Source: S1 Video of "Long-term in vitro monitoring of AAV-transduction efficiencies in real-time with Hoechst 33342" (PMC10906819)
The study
The authors set up a way to count transduced cells repeatedly in living cultures, using a low dose of a live DNA dye, automated fluorescence imaging and image analysis software.

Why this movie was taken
It compares different amounts of one virus on one cell type. ARPE-19 cells (a human retinal pigment epithelium line) were seeded in 48-well plates with 28 nM Hoechst and given AAV-DJ-CMV-GFP, which makes transduced cells express GFP (green). Four panels: control (no virus, top left), and multiplicity of infection (MOI, genome copies per cell) 50k (top right), 100k (bottom left) and 200k (bottom right). Outlines are drawn by software: blue, Hoechst-gated nuclei; red, those classed as GFP positive by an intensity threshold. The on-screen legend says Hoechst 33258; the paper says 33342. Widefield live-cell imager, one image every 30 min for 96 h; the printed clock appears to be hours:minutes. Cell counts are overlaid at the end. Scale bars 1000 µm.

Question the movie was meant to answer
How do GFP signal and cell number change over time at each virus dose?

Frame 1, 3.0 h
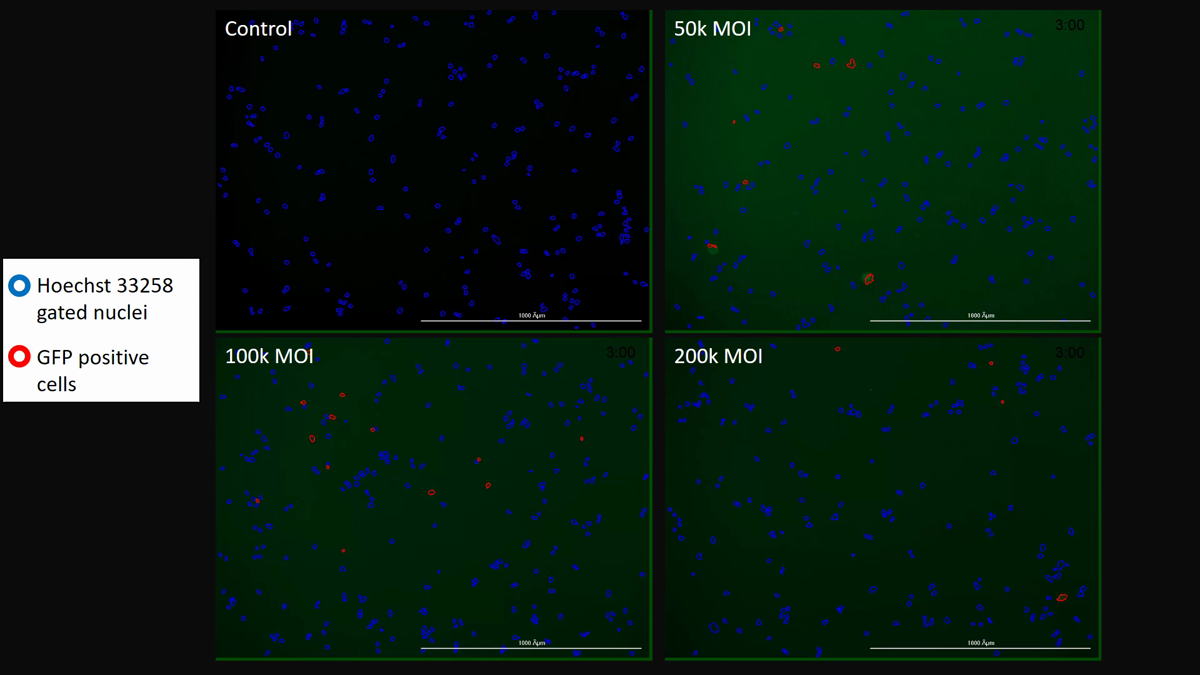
ARPE-19 cells are human retinal pigment epithelial cells that attach, spread and divide toward a monolayer. AAV-DJ, an engineered hybrid capsid, is known from other work to bind the cell surface, enter by endocytosis, travel to the nucleus and uncoat there. Its single-stranded genome must normally become double-stranded before the CMV promoter can drive GFP, and the protein must then fold and accumulate, so a delay of many hours is expected. The genomes mostly remain episomal, so division should dilute them. Hoechst binds DNA in every nucleus, which lets the experiment follow both the transduced fraction and any cost of the virus dose to cell number.

At 3 h the cultures are sparse: nuclei lie singly or in small groups with wide gaps, at broadly similar density in all four wells, leaving room to proliferate. Transduction has not convincingly begun. The software calls only a handful of objects GFP positive in each virus well and none in the control, and the calls do not rise with dose, being most numerous at 100k. Many are tiny or irregular and almost none contains bright signal, so they are probably autofluorescent debris or threshold errors. The diffuse haze, strongest at 50k, is background rather than cellular GFP.

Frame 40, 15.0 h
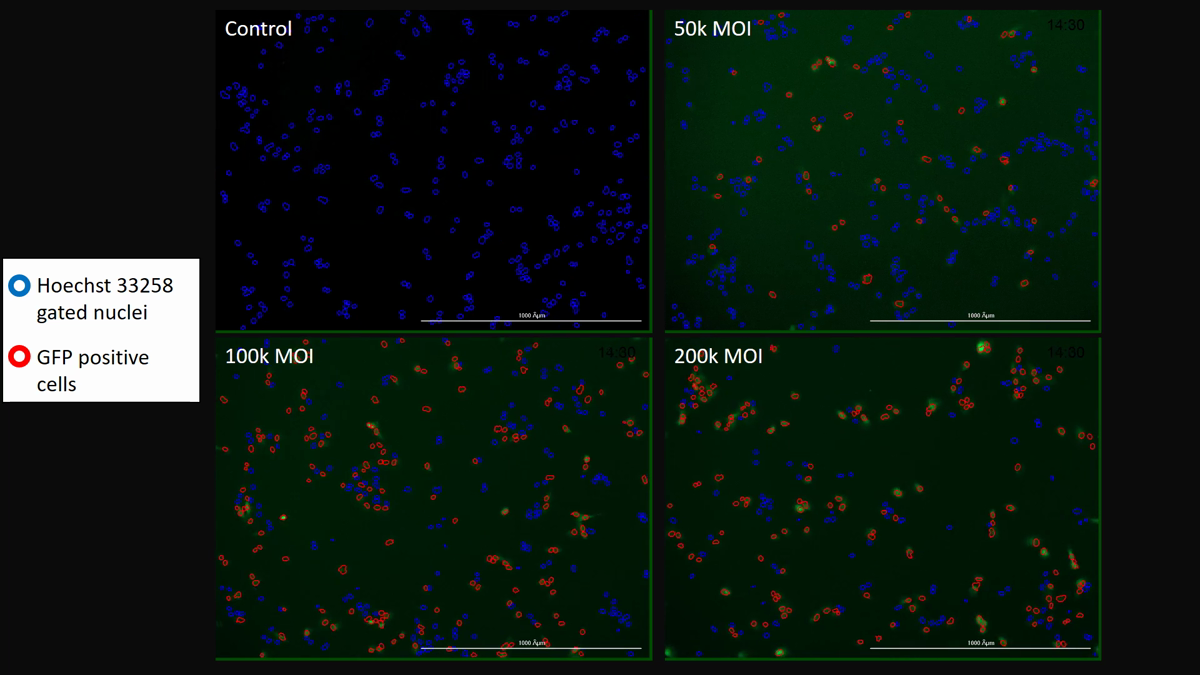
Transduced ARPE-19 cells have begun making enough GFP to cross the detection threshold, and they do so in order of virus dose. At 200k a scatter of positives appears by about 8:30 on the clock, with fewer at 100k; both climb steeply, while 50k rises clearly only after about 10:30. By 14:30 about two-thirds of nuclei at 200k are called positive, roughly half at 100k and about a quarter at 50k, with none in the control.

Cells receiving more genomes probably complete more transcribable double-stranded templates sooner, so GFP accumulates faster. Dose may therefore be shifting the time of detection as well as the final fraction, although 50k's higher background could hide dim cells. Brightness varies widely between neighbours, probably reflecting unequal genome delivery or conversion.

Most early calls at 100k vanished before this rise, supporting the artefact reading. Nuclei are now about half again as numerous in every well, at 200k as much as in the control, consistent with proliferation, so virus has no visible cost to cell number yet.

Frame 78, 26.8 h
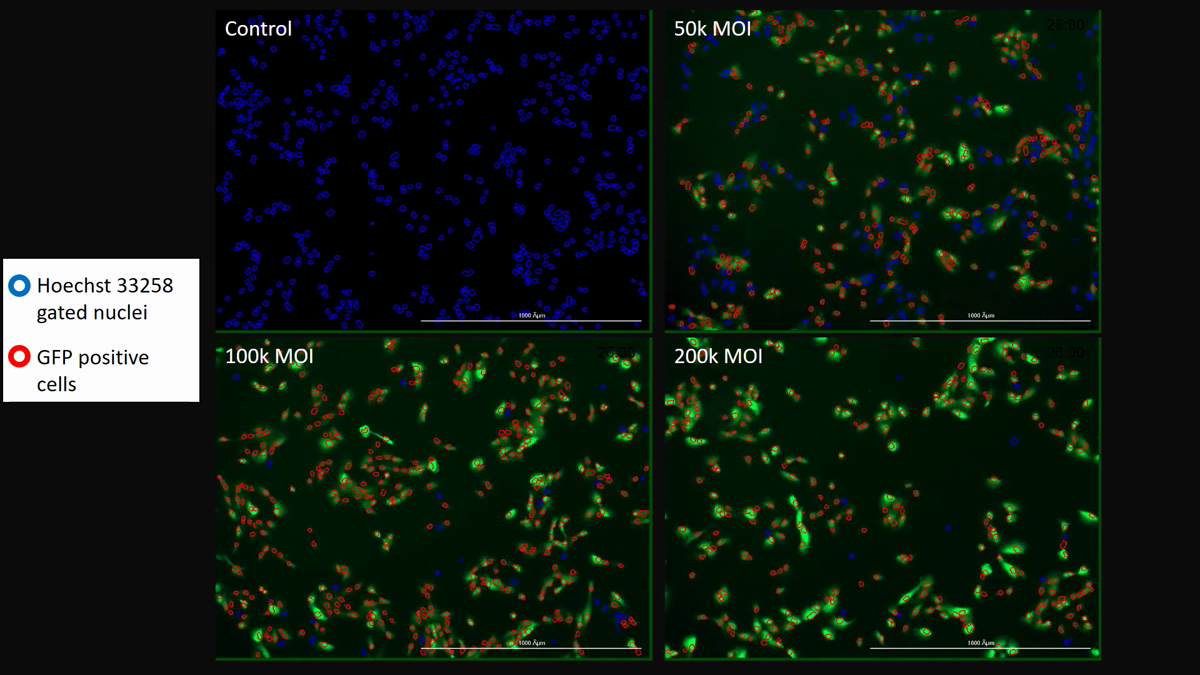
Transduction is now close to saturating in fraction at the two higher doses, while GFP per cell keeps rising. At 200k only scattered nuclei remain negative by about 21 h, and 100k reaches a similar state a few hours later. 50k continues recruiting cells: nearly two-thirds of nuclei are positive by 26 h, but groups of negatives persist. Dose has therefore mainly shifted timing so far, with 50k's final fraction unresolved.

Once positive, cells brighten until GFP fills the cytoplasm and reveals spread or elongated bodies, brightest at 200k. GFP is known to be long-lived, so steady transcription from episomes would accumulate it, probably aided by continuing genome conversion. Dim positives beside very bright ones suggest template number still differs between cells.

Proliferation is now splitting by dose. Since 15 h nuclei have risen by roughly two-thirds in both the control and 50k, by about 40% at 100k and by only about a quarter at 200k, which keeps wide gaps. All wells had grown alike until then, so early slowing or loss at the higher doses fits better than uneven seeding, though one field per dose leaves local density as an alternative.

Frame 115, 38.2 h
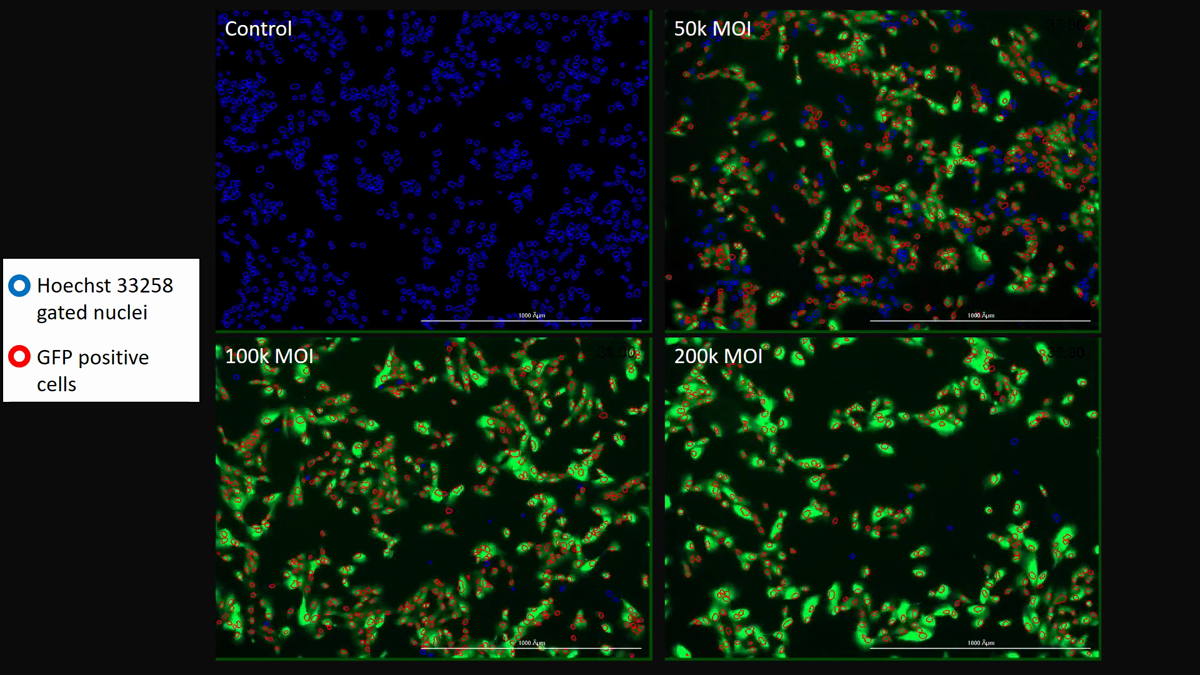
Transduced cells are now mainly accumulating GFP rather than newly crossing the threshold. At 100k and 200k nearly every nucleus is already positive, yet cell bodies brighten steadily, most intensely at 200k, as expected if active episomes keep producing a stable protein. Two of the few remaining negatives at 200k stay fixed in bare areas throughout, so they may be debris or dead nuclei rather than resistant cells.

At 50k, GFP also rises in individual cells, but groups of negative nuclei persist among positive neighbours. These cells probably received too few functional genomes; division of negative cells, or dilution of episomes, could maintain the groups.

Proliferation now separates the wells more clearly: nuclei multiply strongly in the control and visibly at 50k, more modestly at 100k, while 200k changes little and keeps its large gaps. This strengthens the case for a dose-related cost. Slower division, possibly from a DNA-damage response to the viral genomes or from GFP overload, fits, as no widespread death is visible, but balanced division and loss remains possible.

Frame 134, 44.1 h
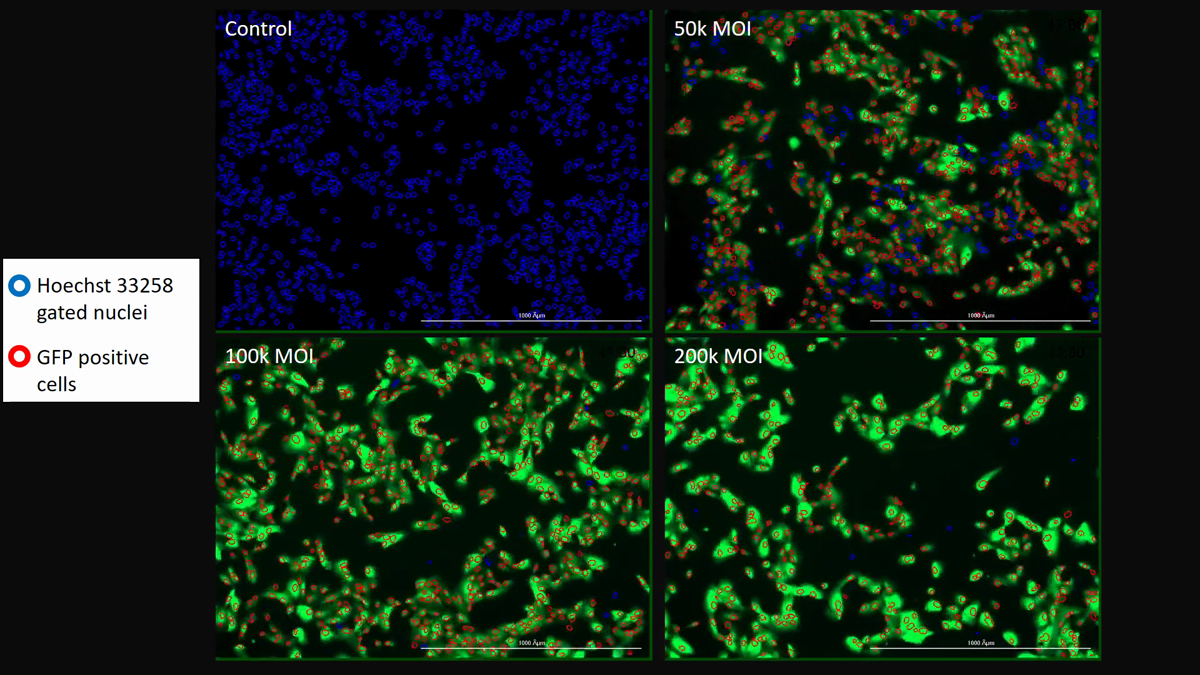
The cultures are now diverging mainly through proliferation. Control nuclei keep multiplying and fill gaps, 50k and 100k gain somewhat less, and 200k gains hardly any. Its cells are not inert: GFP-filled bodies shift, change contacts and regroup into strands and clumps, yet the wide gaps stay open. Motility without net expansion points to impaired division rather than general collapse, though a few losses offset by divisions would look similar. The nuclear outlines at 200k are not clearly larger than those in the control, so they give no sign of cells swelling while held before mitosis, although such coarse outlines cannot exclude an arrest.

At 50k, the positive share levels off at about 77%, its highest so far. The negative nuclei are still grouped among dim and bright positives and have stayed roughly constant in number for many hours while the positives increased, so recruitment has so far kept pace with growth of untransduced cells; calls near the threshold also flicker. At 100k and 200k nearly all cells stay positive and bright, as expected if GFP production outpaces dilution. The isolated negatives at 200k remain fixed while neighbours move, supporting the debris or dead-nuclei reading.

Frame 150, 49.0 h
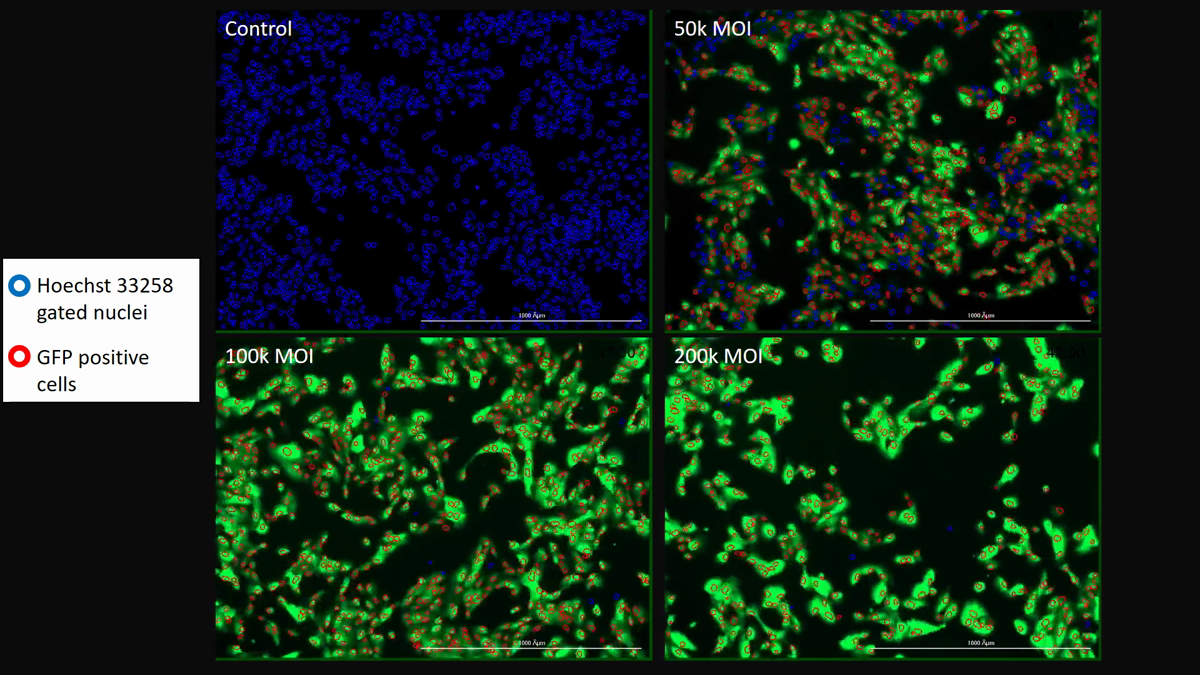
ARPE-19 cells at 200k remain alive and motile but still fail to fill their space. GFP-filled strands draw into compact clumps, contacts break elsewhere, and an isolated cell shortens and re-elongates without dividing. This supports weak net proliferation rather than paralysis. A few small, bright, rounded or speckled bodies also appear beside larger cells from about 46 h. They may be blebbing or dying cells, so limited loss probably deserves more weight than before, although rounding for mitosis or migration is possible.

Control nuclei continue to pack into the remaining gaps. At 100k, GFP-bright bodies fill more of the well, mostly by brightening and spreading, because its nuclei increase by only about 5%. At 50k, positive cells brighten while the negative groups persist and begin to grow, so late expression has not rescued them.

At 200k, two isolated negatives stay fixed in the lower gap. Another, in the upper gap, is reclassified as positive at about 47 h when a small GFP-bright cell moves up against it, although its own interior stays dark. It has therefore not switched on GFP; light from its neighbour probably carried it over the threshold, and it remains a candidate for debris or a dead nucleus.

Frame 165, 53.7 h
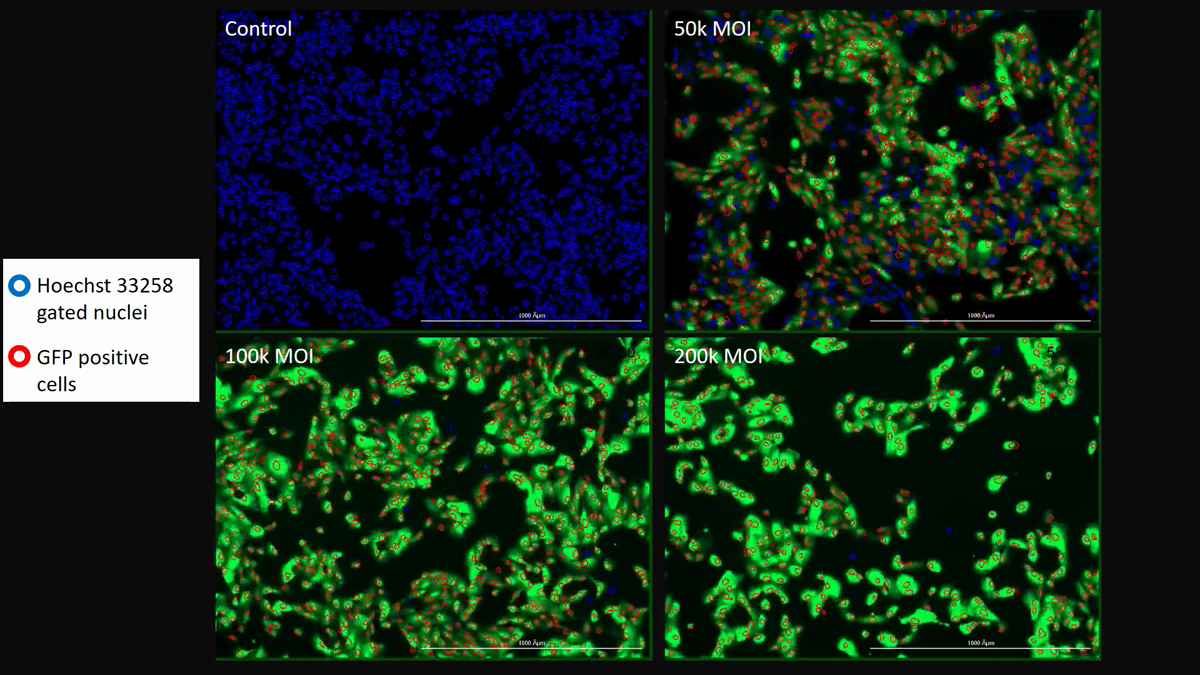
ARPE-19 cells in the two high-dose wells are now mostly rearranging and adhering to one another. At 200k, a loose ring of GFP-bright cells closes its central gap and becomes a solid clump by about 53 h, while some isolated elongated cells shorten into compact bodies without visibly dividing. Crawling and cell-cell adhesion therefore still work, but the large gaps persist. Many bodies look saturated, so a further GFP rise or plateau cannot be judged there.

One 200k patch keeps dim GFP and small, closely packed nuclei beside bright, larger-nucleated cells. These cells may carry fewer active genomes and still divide, diluting GFP, but division is not resolved.

Net growth has now stalled at 100k as well as at 200k: neither well adds gated nuclei over these hours, whereas the control and 50k still do. At 100k, long strands shorten and gather into clumps, opening gaps, so covered area is a poor proxy for cell number. Control nuclei also pack into dense sheets around persistent gaps, so open space alone does not show toxicity; its much higher nuclear density does separate it from 200k. At 50k, crowded mixed patches remain.

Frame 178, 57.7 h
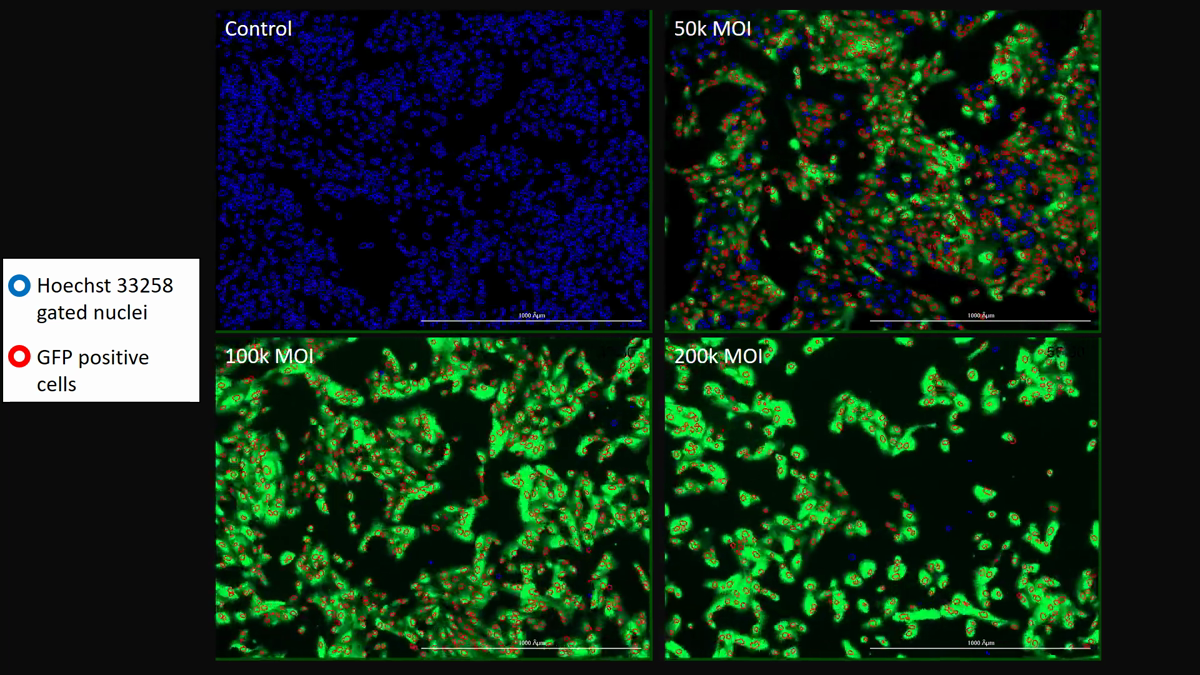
ARPE-19 cells at 200k keep remodelling their contacts without expanding to fill the well. The upper cluster gathers into a thicker, compact mass while one of its cells trails or extends a thin process into the gap. Lower down, a compact GFP-bright body stretches over about 4 h into a long bridge toward its neighbours. Such shape changes need a working cytoskeleton and adhesions, so these cells remain functional, although the bare areas stay open and no clear wave of death appears.

At 100k, strands also condense into bright masses beside widening gaps, so adhesion and contraction probably outweigh spreading locally. Control cells instead encroach on part of their diagonal gap, probably by both migration and division.

At 50k, negative nuclei remain grouped and look slightly more numerous in crowded regions, consistent with growth of untransduced cells, though threshold flicker contributes. A few small new negative calls in the 200k gaps, without visible cell bodies, are more likely debris than cells losing GFP.

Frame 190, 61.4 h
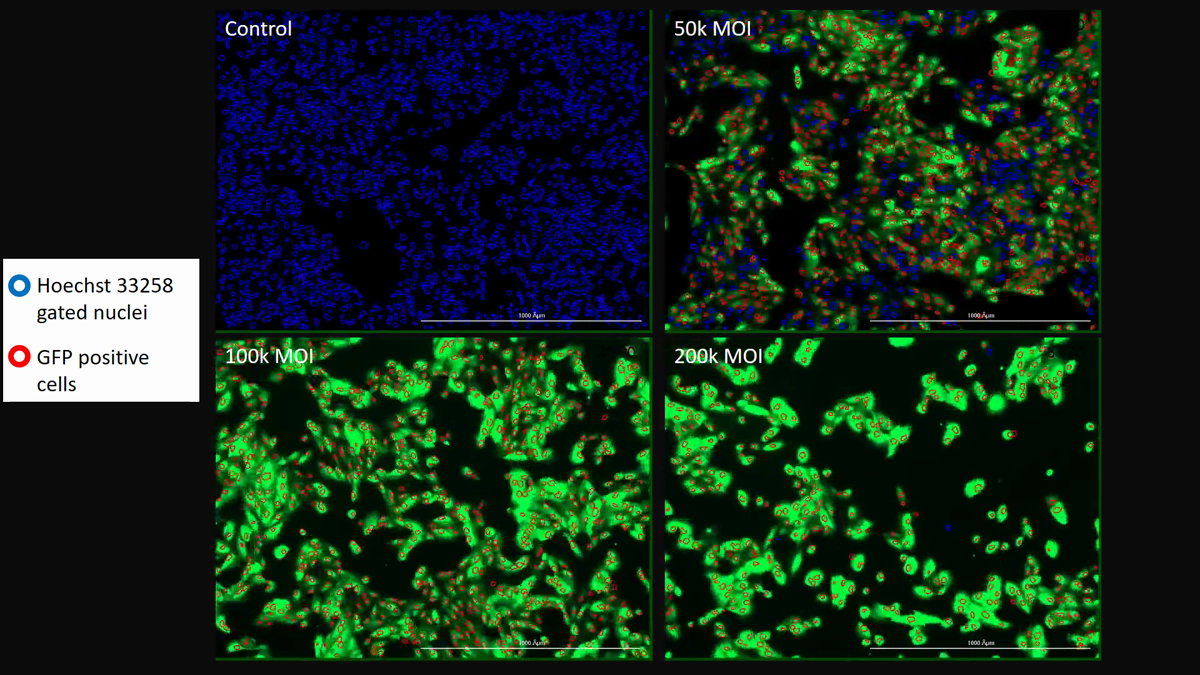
ARPE-19 cells in the high-dose wells keep pulling into compact islands, and at 200k the number of gated nuclei is now starting to fall, by about 5% over these hours. The thin process trailing from the upper 200k cluster is withdrawn, and the long bridge lower down shortens, breaking away from its neighbours on one side. These contacts are therefore made and released within hours, as expected of living, contractile cells. At 100k, a narrow chain of cells between two masses also disappears, leaving a gap as the masses thicken, but its nuclear number holds steady.

The fall at 200k could be loss of cells or nuclei hidden as bodies pile up. A round, blurred, GFP-bright body beside an upper cluster loses its gated nucleus as it rounds, so a cell lifting out of focus can drop from the count without dying. Most of the brief small negatives in the gaps are gone, supporting debris; one long-fixed negative is instead called positive from about 60 h, when a bright cell settles next to it, which is probably spillover.

Control nuclei crowd the edges of the round gap and narrow the diagonal one, while 50k keeps its negative groups in dense regions. The proliferation difference therefore persists.

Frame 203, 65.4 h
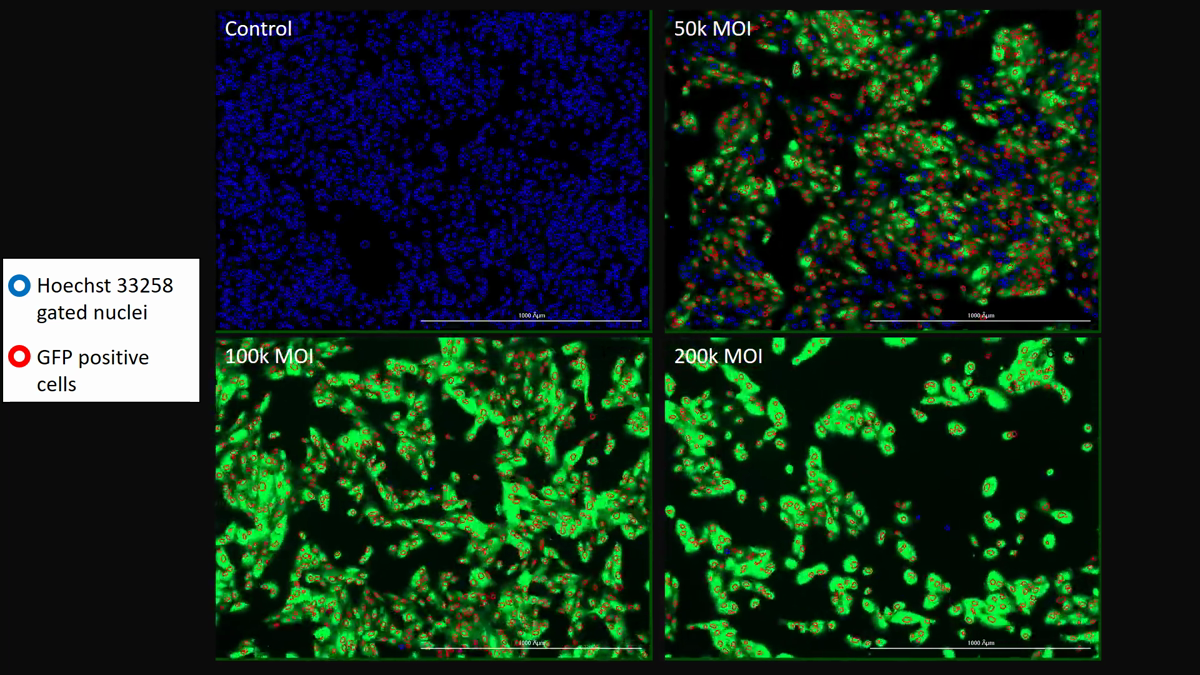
ARPE-19 cells in the high-dose wells keep exchanging contacts, and condensation remains reversible. At 200k, the broad upper cluster rounds into a compact island while the central cluster extends a projection upward, and the former lower bridge has shortened, leaving separate bodies. At 100k, cells realign into a longer strand across the central gap toward the neighbouring mass, and a cell near the far edge draws out a thin process. Crawling, adhesion and contractility therefore persist despite heavy GFP loading.

The blurred, round 200k body has respread rather than died: it elongates in place from about 62.5 h, shows a gated nucleus again for a time, and now adjoins the cluster as an elongated cell. Rounding and lifting off are therefore reversible, and weak evidence of death.

Even so, gated nuclei at 200k drop by nearly a tenth over these hours, while 100k stays level and the control and 50k still creep upward. Some cell loss is likely, but nuclei buried in condensing clusters would also leave the count. The bare areas gain no obvious cells. At 50k the positive share slips to about 70% as negatives increase, and the brief, scattered negatives at 100k are probably debris or threshold flicker.

